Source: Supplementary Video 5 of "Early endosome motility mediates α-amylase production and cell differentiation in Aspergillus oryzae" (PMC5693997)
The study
The authors examine early endosomes, organelles of the endocytic pathway, in the filamentous fungus Aspergillus oryzae. They delete Aohok1, the gene for a homolog of Hook proteins, which in other fungi link early endosomes to motor proteins, and ask what the deletion does to the cells.

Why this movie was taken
It is part of the basic description of the Aohok1 deletion strain; a separate movie shows the same marker in A. oryzae without this deletion. A living ΔAohok1 hypha expresses EGFP-AoRab5, an N-terminal EGFP fusion of the small GTPase Rab5 homolog, used as the early endosome marker. The single greyscale panel shows EGFP fluorescence (brighter means more signal), taken on a Leica SP8 confocal microscope with a 100× objective. Cells were grown from conidia in a glass-base dish at 30 °C for about 20 h. There are 82 frames; the printed clock runs from 0 to 9.99 s, about 0.12 s per frame. Scale bar 25 µm.

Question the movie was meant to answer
Where is the early endosome marker in a hypha lacking Aohok1, and does it move, how and how far?

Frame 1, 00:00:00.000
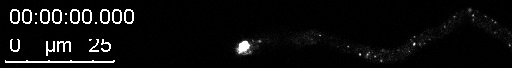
A hypha of *A. oryzae* is a tube that grows at its tip, and its early endosomes serve as a long-range transport system. They receive endocytosed material, carry Rab5 GTPase on their membrane, and in related fungi run both ways along microtubules. Kinesin-3 takes them toward the plus ends, which mostly face the apex near the tip, and dynein brings them back. In *A. nidulans*, a Hook protein working with FTS and FHIP connects early endosomes to dynein. This hypha lacks the homolog, AoHok1, so the movie tests whether EGFP-AoRab5 compartments can still travel without that adaptor.

At the start, the AoRab5-positive compartments are very unevenly distributed. A dense mass about 3 µm across fills what appears to be the hyphal apex, where the fluorescent outline of the cell ends. Behind it, only small, dim puncta are scattered through more than 50 µm of hypha, over a faint haze that is probably cytosolic AoRab5 or unresolved vesicles. The mass is saturated, so individual endosomes in it cannot be counted. This pattern would fit endosomes that reach the tip but fail to leave by dynein, though one frame shows only position. Whether the mass stays put and the puncta run, jiggle or stand still must come from the following frames.

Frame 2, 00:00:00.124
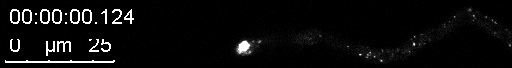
The AoRab5 compartments did not visibly rearrange over this 0.12 s. The apical mass keeps its size and position, and the brighter puncta along the hypha can be matched to the same places, with only flicker in the dimmest ones.

That does not yet show that they are immobile. In other filamentous fungi, motor-driven early endosomes travel at roughly 2-3 µm/s, so even a running endosome would advance only about 0.3 µm between these frames, close to what can be resolved here. Free diffusion of an organelle this size in crowded cytoplasm would shift it even less. A punctum carried by kinesin-3 or dynein should add up a directed path of several micrometres within a couple of seconds, whereas an unattached one should only jitter around one spot, so the coming seconds will separate the two.

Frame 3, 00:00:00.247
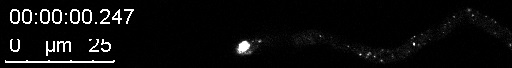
The AoRab5 compartments again show no clear net movement. The apical mass keeps its shape and brightness, with no punctum seen to break away toward the rest of the hypha, and the brightest subapical puncta remain at the same places. Fainter puncta differ from the previous frame, but by no more than noise or slight shifts in focus would produce.

About a quarter of a second has now passed since the start, in which an endosome running steadily at 2-3 µm/s would have covered roughly 0.5-0.75 µm, enough to notice for a bright, isolated punctum. So those few brightest compartments are probably not on a fast run at this moment. This does not yet implicate the loss of AoHok1, since early endosomes in normal hyphae also pause between runs, and a dim runner could be missed. Exchange of endosomes within the saturated apical mass would also go unseen.

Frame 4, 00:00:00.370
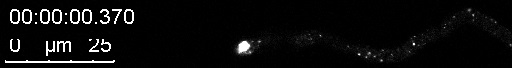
The AoRab5 compartments still show no clear directed run. The apical mass holds its place and outline, and the punctum on the rising stretch and most of the bend cluster stay where they were. The exception is the bright punctum at the tipward edge of that cluster, which now sits about 0.3 µm closer to the apex than in the previous frame. One such step could be a motor engaging or a random jostle, and only continued movement the same way would tell.

The clock stands at 0.37 s, enough for an endosome running steadily at the 2-3 µm/s known from other fungi to cover about 0.7-1.1 µm. The other bright subapical compartments have not done so, which fits organelles not engaged with a motor, though a pause between runs would look the same this early. The stable mass likewise shows no visible net loss of endosomes from the apex, but its saturation could hide a small one.

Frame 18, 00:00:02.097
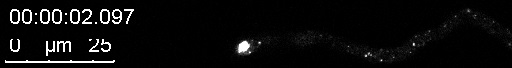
One AoRab5 compartment is travelling, so long-range movement is not abolished in this hypha. The bright punctum that sat at the tipward edge of the bend cluster leaves it and moves about 2.6 µm toward the apex, slowly and in steps at first (about 1 µm/s) and then at about 2.3 µm/s. By 2.10 s it is passing beside the stationary punctum just tipward of the cluster. A path this long, in one direction and at this speed, points to a motor rather than jostling. Kinesin-3 is the likely candidate, since it drives tipward endosome runs in related fungi. The punctum dims as it goes, probably because it leaves the focal plane.

The other bright compartments look confined. Over these 1.7 s a steady 2-3 µm/s run would cover about 3.5-5 µm, yet the punctum on the rising stretch and the small one just behind the apical mass move no more than about 0.3 µm. The remaining members of the bend cluster shift by a few tenths of a micrometre without a consistent direction, as expected for organelles jostled in cytoplasm.

The apical mass persists with no visible departure, which fits impaired dynein loading without AoHok1.

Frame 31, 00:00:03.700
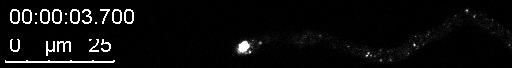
The AoRab5 compartment that left the bend cluster keeps running toward the tip and speeds up to about 3 µm/s, passing the stationary punctum beside its path. It dims and is lost at about 3 s, after a total path of roughly 5.5 µm and still about 24 µm behind the apex, so it is not seen to reach the apical mass. This shows that at least one endosome can still engage a motor productively without AoHok1, most likely kinesin-3.

It is an exception. The punctum on the rising stretch and the one just behind the apical mass stay within about 0.2 µm of their positions at 2.1 s, and the one at the crest of the hypha within about 0.4 µm. The remaining compartments in the bend shift relative to one another but stay together, which fits passive jostling in crowded cytoplasm, perhaps with tethering.

The apical mass neither shrinks nor visibly sheds a punctum. Endosomes probably collect there because kinesin-3 can still deliver them, if rarely, while dynein-driven return is impaired. No arrival at the mass is seen, so the accumulation may have formed earlier.

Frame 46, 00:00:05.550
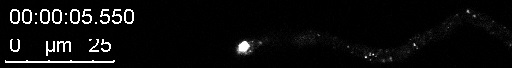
A second AoRab5 compartment begins a run, this time away from the apex. A faint punctum on the far side of the crest, more than 60 µm behind the tip, becomes distinguishable at about 5.0 s and by 5.55 s has moved nearly 2 µm rearward at about 3 µm/s. The speed points to a motor, but the direction does not name it. Dynein may occasionally attach without AoHok1, or kinesin-3 may be walking on a microtubule of opposite orientation, since in *U. maydis* only the cell ends have uniformly oriented microtubules and the middle carries antiparallel bundles (PMC5476193).

The brighter compartments still move only locally. The punctum on the rising stretch and the one behind the apical mass hold their places, and the one at the crest drifts by about 0.3 µm. In the bend, one member creeps about 0.6 µm along the hypha away from the apex, at roughly 0.3 µm/s, and the cluster spreads while its members stay neighbours.

Such rare running fits a Hook that supports attachment of both motors, as Hok1 does in *U. maydis* (PMC4148197), although many of these puncta may simply be a poorly motile subset. The apical mass persists without a resolvable departure.

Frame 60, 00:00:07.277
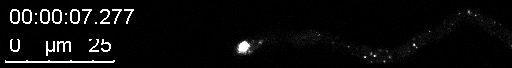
The faint AoRab5 compartment beyond the crest continues its rearward run at about 3 µm/s and reaches the end of the recorded stretch of hypha at about 6.2 s. Its visible path is at least 3.7 µm, without a pause or reversal, as expected for motor-driven transport. Its true length is unknown because the endosome leaves the field.

The brighter compartments remain confined. Over these 1.7 s a steady 2-3 µm/s run would cover about 3.5-5 µm, yet the punctum on the rising stretch, the one behind the apical mass and the one at the crest stay within roughly 0.3 µm of their earlier places. In the bend, the member that has been creeping moves another half micrometre or so, mainly lengthwise and away from the apex, while a neighbour shifts about as far mostly across the hypha. At about 0.3 µm/s the lengthwise creep is some tenfold slower than the run, so it may be jostling, drift with a neighbouring structure or a weak, intermittent pull. A dim punctum about 4 µm behind the one on the rising stretch brightens without travelling, probably by coming into focus.

The apical mass persists without a visible departure, consistent with endosomes failing to leave the tip, although its saturated interior remains unresolved.

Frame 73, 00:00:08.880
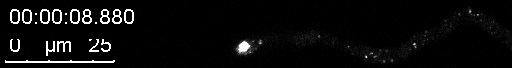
The traceable AoRab5 compartments remain locally confined, with no sustained run toward or away from the tip. By 8.88 s, a steady 2-3 µm/s run would have covered about 18-27 µm, yet the punctum on the rising stretch, the one behind the apical mass and the one at the crest have stayed within a few tenths of a micrometre of their places at 7.3 s.

In the bend, the tipward punctum shifts about 0.3 µm while its neighbours dim, more likely by leaving focus than by departing. The dim punctum behind the rising stretch has faded without a visible path, which supports the focus explanation.

The apical mass persists without a resolvable departure. In *A. nidulans*, dynein still accumulates at microtubule plus ends without HookA, so the missing step here is probably endosome attachment rather than dynein's presence at the tip. This movie shows neither motors nor microtubules, however, so a broader transport defect remains possible.

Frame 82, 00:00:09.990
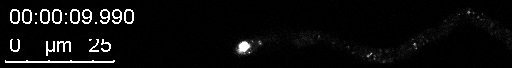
The AoRab5 compartments end the movie massed at the apex with few bright puncta behind it, and transport has been rare rather than absent. In 10 s only two clear runs were seen, one tipward over about 5.5 µm from the bend and one rearward over at least 3.7 µm beyond the crest, both reaching about 3 µm/s. Everything else that can be followed stayed local. In this last second the puncta on the rising stretch and behind the apical mass hold their places and the one at the crest shifts by about 0.3 µm. In the bend, the tipward punctum creeps roughly half a micrometre away from the apex while a neighbour moves about as far across the hypha.

The companion movie of the strain that retains AoHok1 is very different: bright puncta line the hypha out to the tip without an apical mass, and dozens of runs in both directions occur in the same time at similar speeds. The simplest reading is that without AoHok1 endosomes seldom engage a motor, but those that do can move at normal speed. Those at the tip seem unable to return. This movie shows neither how the mass formed nor exchange within it, and with one hypha of each strain the comparison is qualitative.

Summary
Early endosomes in filamentous fungi carry Rab5 and normally shuttle along microtubules, kinesin-3 taking them toward the tip and dynein bringing them back. In other fungi, Hook proteins connect them to this machinery. In this hypha lacking AoHok1, EGFP-AoRab5 was already concentrated at 0 s in a dense mass about 3 µm across at the apparent apex, with sparse small puncta behind it. The mass stayed in place to 9.99 s without a resolvable departure or arrival. Most traceable puncta only jostled, moving a few tenths of a micrometre, and some crept up to about a micrometre over several seconds. Two endosomes ran. One left the bend cluster at about 0.4 s and travelled some 5.5 µm tipward, speeding up from about 1 to 3 µm/s, until it was lost at about 3 s, 24 µm short of the apex. Another, beyond the crest, ran at least 3.7 µm rearward at about 3 µm/s between 5.0 and 6.2 s and left the field. Endosomes without AoHok1 therefore seem to engage motors seldom, rather than being unable to move.

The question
The movie answers it for this hypha. Location: the apical 5 µm holds at least about 40% of the AoRab5 signal in the first 60 µm, a minimum because the mass is saturated. In the companion movie of the strain retaining AoHok1, the same region holds about 10% and puncta line the whole hypha. Movement: two runs longer than 2 µm were found here in 10 s, against about forty by the same tracking in that strain, with similar speeds of about 2-3 µm/s. The loss is therefore mainly in how often runs start. Dim runners and exchange within the mass remain unresolved, and part of the hypha near the tip is dim and probably out of focus. One hypha of each strain gives no measure of variation, and restoring AoHok1 would be needed to prove the cause.

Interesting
1. Puncta in the bend, roughly 30 µm behind the apex, mostly stay neighbours while rearranging, although one runs away from the group and another creeps about 1 µm rearward between 3.7 and 7.3 s. They may be tethered to one another, to another organelle or near a septum. The grouping is fairly clear, tethering a guess. Tracking puncta while labelling septa, nuclei and microtubules, with and without microtubule depolymerization, would test it.

2. Runs survive in both directions. In *U. maydis*, Hok1 controls attachment of both kinesin-3 and dynein (PMC4148197), so loss of AoHok1 could make both rare. The tipward run is probably kinesin-3. The rearward one could be dynein attached without AoHok1, or kinesin-3 on an oppositely oriented microtubule. That the runs are motor-driven is likely; which motor is a guess. Kinesin-3 deletion or a dynein mutation in this strain, with microtubule ends labelled, would separate these.

3. The mass stays compact, yet its formation is unseen. It could be fed by rare tipward runs without return, by local endocytosis, or by slow drift: in *U. maydis* without microtubule transport, peroxisomes drift to the tip in a process that depends on actin and myosin-5 (PMC4895713). The persistence is clear, the source unknown. Photobleaching part of the mass, FM4-64 uptake, actin disruption and imaging from germination at unsaturated exposure would tell.

